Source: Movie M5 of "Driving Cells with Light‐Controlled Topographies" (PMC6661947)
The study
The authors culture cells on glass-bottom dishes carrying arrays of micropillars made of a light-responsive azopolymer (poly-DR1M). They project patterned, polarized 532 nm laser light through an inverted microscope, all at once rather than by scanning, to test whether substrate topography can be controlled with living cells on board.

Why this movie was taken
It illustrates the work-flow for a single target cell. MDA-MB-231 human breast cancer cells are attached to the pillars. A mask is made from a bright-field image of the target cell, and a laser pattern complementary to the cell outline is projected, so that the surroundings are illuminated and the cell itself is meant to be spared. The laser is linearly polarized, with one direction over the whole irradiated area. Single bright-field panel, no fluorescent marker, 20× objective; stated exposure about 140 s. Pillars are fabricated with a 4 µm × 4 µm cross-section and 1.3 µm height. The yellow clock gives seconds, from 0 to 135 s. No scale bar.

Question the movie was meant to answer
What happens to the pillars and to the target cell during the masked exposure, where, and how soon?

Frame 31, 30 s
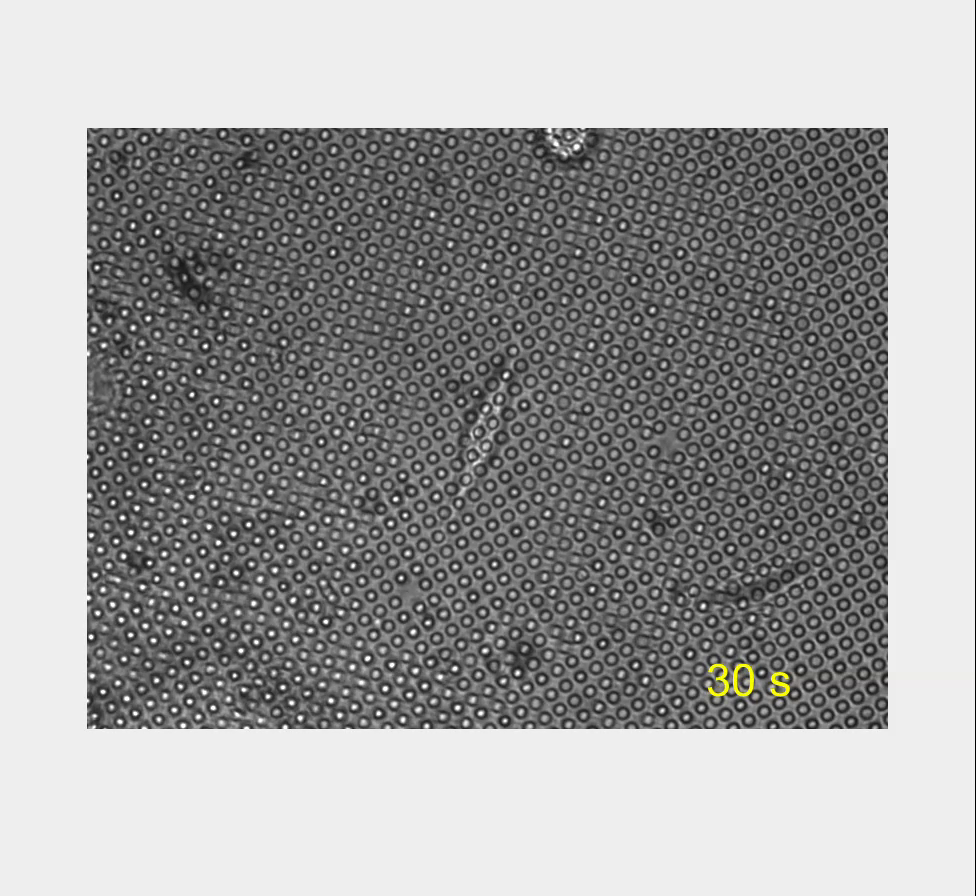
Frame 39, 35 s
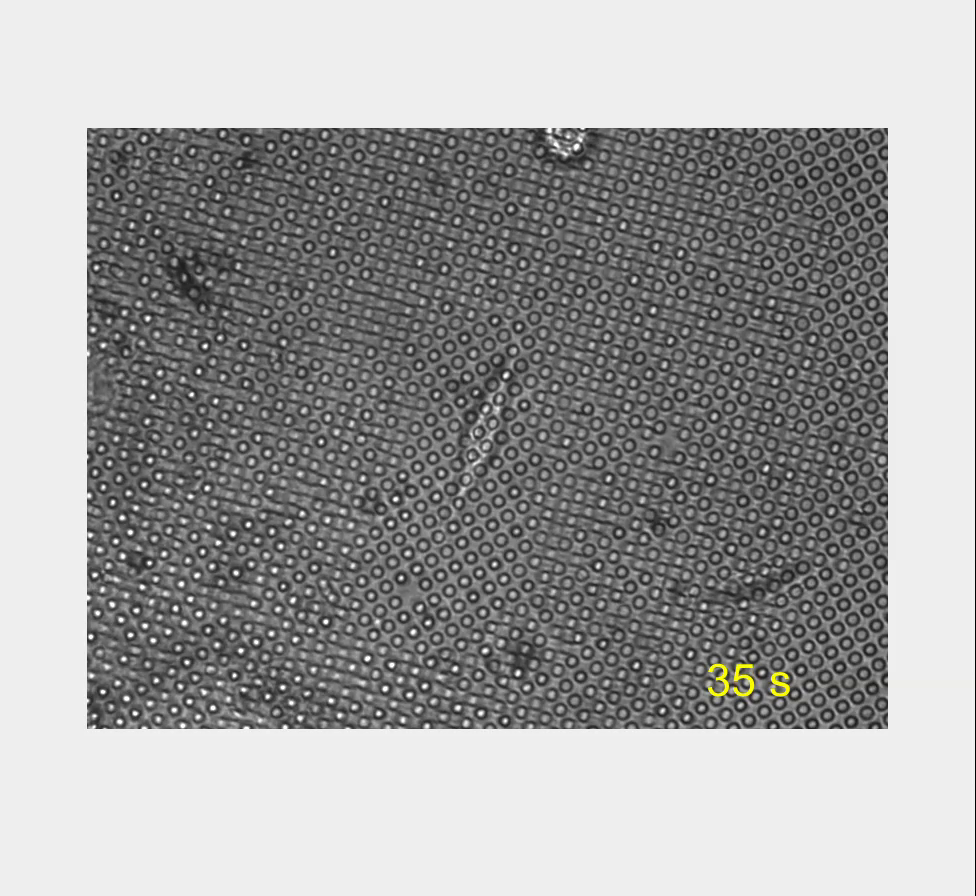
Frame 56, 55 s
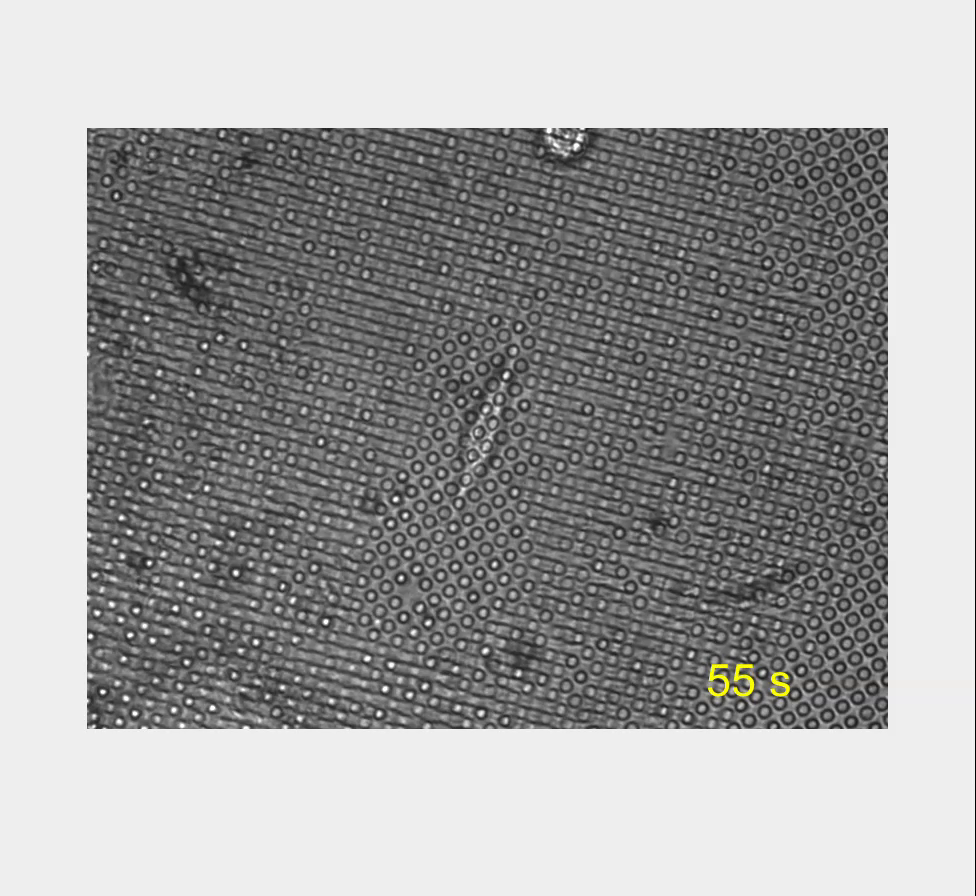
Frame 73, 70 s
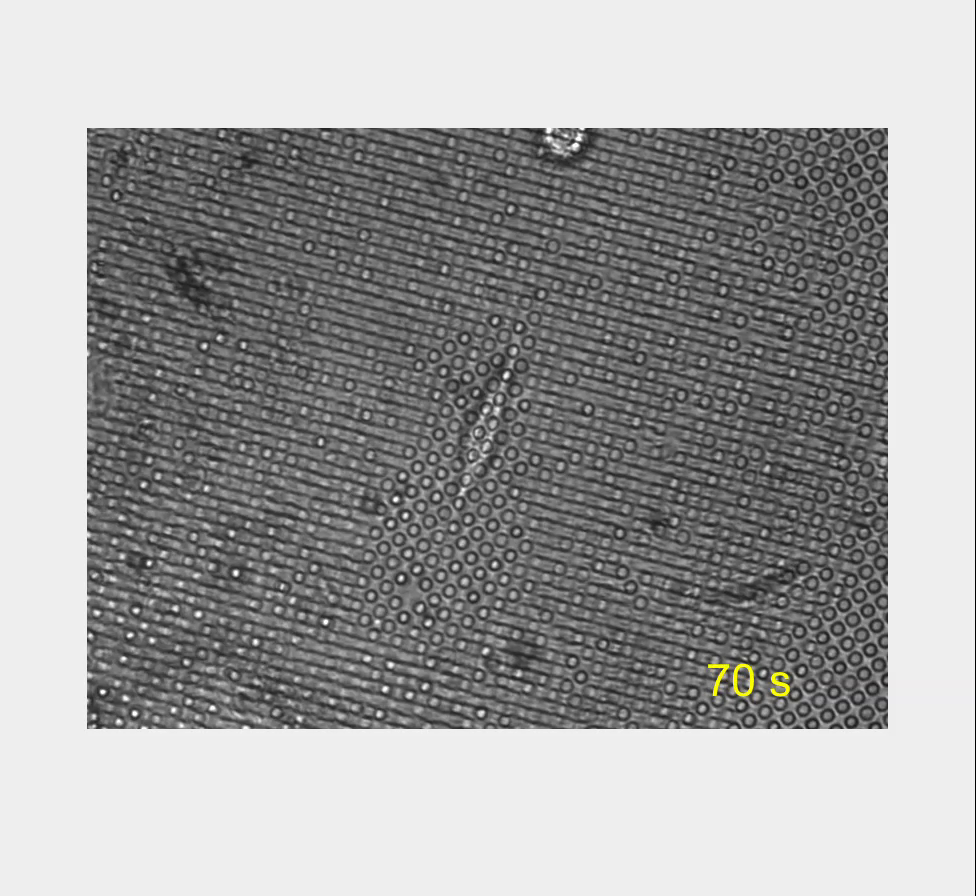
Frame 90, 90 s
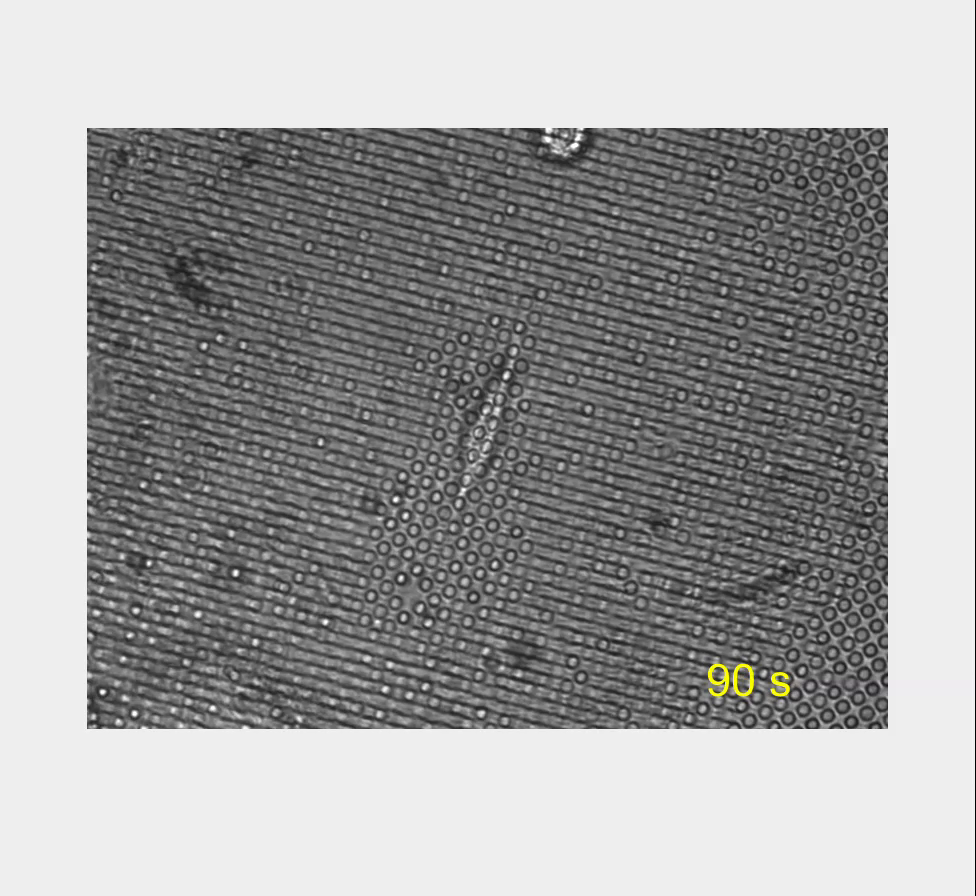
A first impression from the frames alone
The cell without a visible shielded island is displaced while its pillars stretch; the masked target is not. Seen: both sides of the upper-edge cell shift together leftward by about a third of a pillar spacing. The shift starts as pillars at its flank become bars, and the cell's width does not clearly change. The target's tips stay over the same pillars. Inference: moving azopolymer may carry the adhesion sites, or the cell may lose grip on one side and be pulled by the other. Either would make the substrate a way to push or pull a live cell without touching it. Only one cell is seen, it is cropped, and the focus changes near the end of the shift, so the cause is open.

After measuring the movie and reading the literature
Some unmasked cells shift while their pillars stretch
While laser light stretched the tiny plastic pillars under cancer cells, the one unmasked cell in this movie slid a little and 7 of 10 exposed cells in a second movie also moved, in no common direction, whereas the single masked cell stayed put; why they moved is untested.

The deciding controls are missing and cannot be made from these files: the same light on pillars that do not deform, an unirradiated cell over the same minutes, and an adhesion marker. The cause is therefore untested.

What is seen in Movie M5 is one exposed cell and one masked cell. The exposed cell, cut by the top edge, shifts left. Before refocusing its left rim moves 2-4 px and its right rim 4-7 px, against a pillar pitch near 17 px; the interior moves 2.2 px, both halves together. It is still through frame 16 and starts near frames 25-31, as nearby pillars become bars. Surrounding pillars move slightly the other way. The masked spindle moves no more than its substrate. Against a rigid slide, the right rim returns almost to its start after the focus change while the left does not. The two cells also differ in shape, so rounding is confounded with masking.

Movie M14 shows many exposed cells over three minutes. Of 10 tracked, 7 move 6-25 px and 3 stay within 3 px, while pillars register to half a pixel. Along the bars, 4 movers go one way and 3 the other. Five of 7 shift more along the bars than across, a weak hint of polarization dependence, but the largest displacement is across them. That is a spread spindle which holds until about frame 27, then lets go at its upper end and becomes a ball within two or three frames; it is the only recoil in 10 cells. After light-off, 4 of 7 movers slow, 2 continue and 1 speeds up, so motion is not strictly tied to light.

Opposite directions argue against cells being conveyed by the polymer. They suit the reader's other idea: anchorage yields on one side and contractility does the rest. Bent pillar tails beside one round cell fit this, but an odd pillar also appears where no cell sits, and the automatic count near cells is contaminated. Ordinary motility and a direct response to light or heat remain open.

The paper calls the masked target unperturbed and counts deaths; I found no mention of movement during exposure. Fig. 1e-h does not mark the upper-edge cell, and Fig. S4e shows the M14 spindle replaced by a round cell without remark. The nearest other paper opened, PMC9355574, patterns the same polymer under living cells and reports later adaptation. What remains is modest: a caution that some unmasked cells move or recoil within minutes of patterning.

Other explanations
1) Ordinary motility or spontaneous rounding, about 28%. For: a few px per minute; 3 of 7 movers do not slow after light-off; 3 of 10 do not move. Against: stillness before onset in M5 (about 20 s), but the M14 pre-laser baseline is only two frames (5 s).
2) Acute light or heat response of the cell, independent of pillar movement, about 20%. For: M14 cells are directly irradiated and the M5 masked cell is not. Death counts (Fig. S5 caption) do not exclude sublethal contraction. Light and pillar deformation coincide everywhere, so this cannot be separated.
3) Passive carriage by flowing azopolymer, about 8%. For: M5 motion is roughly along the bars, and 5 of 7 M14 movers shift more along than across the bars (two-way chance would give about half; n too small). Against: opposite signs (4 versus 3), the largest displacement is across the bars, pillar centroids barely move, and the M5 substrate moves the other way.
4) Focus or pillar-lensing artefact as the whole effect, about 4%. Explains rim steps and the outline change after frame 98, not the shift of both halves before it, nor M14.
Stage drift: rejected.

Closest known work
Opened: PMC6661947 (source; same data, displacement not measured) and PMC9355574 (opened by keyword only, a check: patterning pDR1m beneath living stem cells, later changes in adhesion, shape and nucleus; no hit describing movement during exposure). What is left as new against these: a minute-scale count of exposed cells that shift, and one recoil. Not opened, abstract openings only: PMC10724422 (azobenzene film deformation triggers rapid calcium rises in epithelial cells), PMC6274334 (nanoparticles carried by azopolymer flow), PMC6661940 (light-controlled subcellular detachment on photoresist), PMC4987756 (light shaping of azopolymer pillars, no cells). The search was narrow, so absence of a report is weak evidence.

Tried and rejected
Drift and field magnification from pillars: wrong sign and too small. Single-template tracking of the M5 cell: ambiguous after frame 60 because static pillars show through it. Rim widths after frame 98: focus changed. Rim trace rows 15-21: jumps 7 px in one step. M14 template tracking underestimates R1: by eye its centre moves from about (95,92) to (103,112). M14 tracks of R5 and the recoiling spindle have low minimum correlation (0.29, 0.14), so their sizes are approximate; the recoil itself is visible. Near/far pillar orientation: near set includes cell texture, not used as proof. Fig. 1 scale bar: gave a pitch inconsistent with the stated 5 or 7 um, so no micrometres are quoted. The later M14 frames, about 6 min apart, were not tracked for a motility baseline.

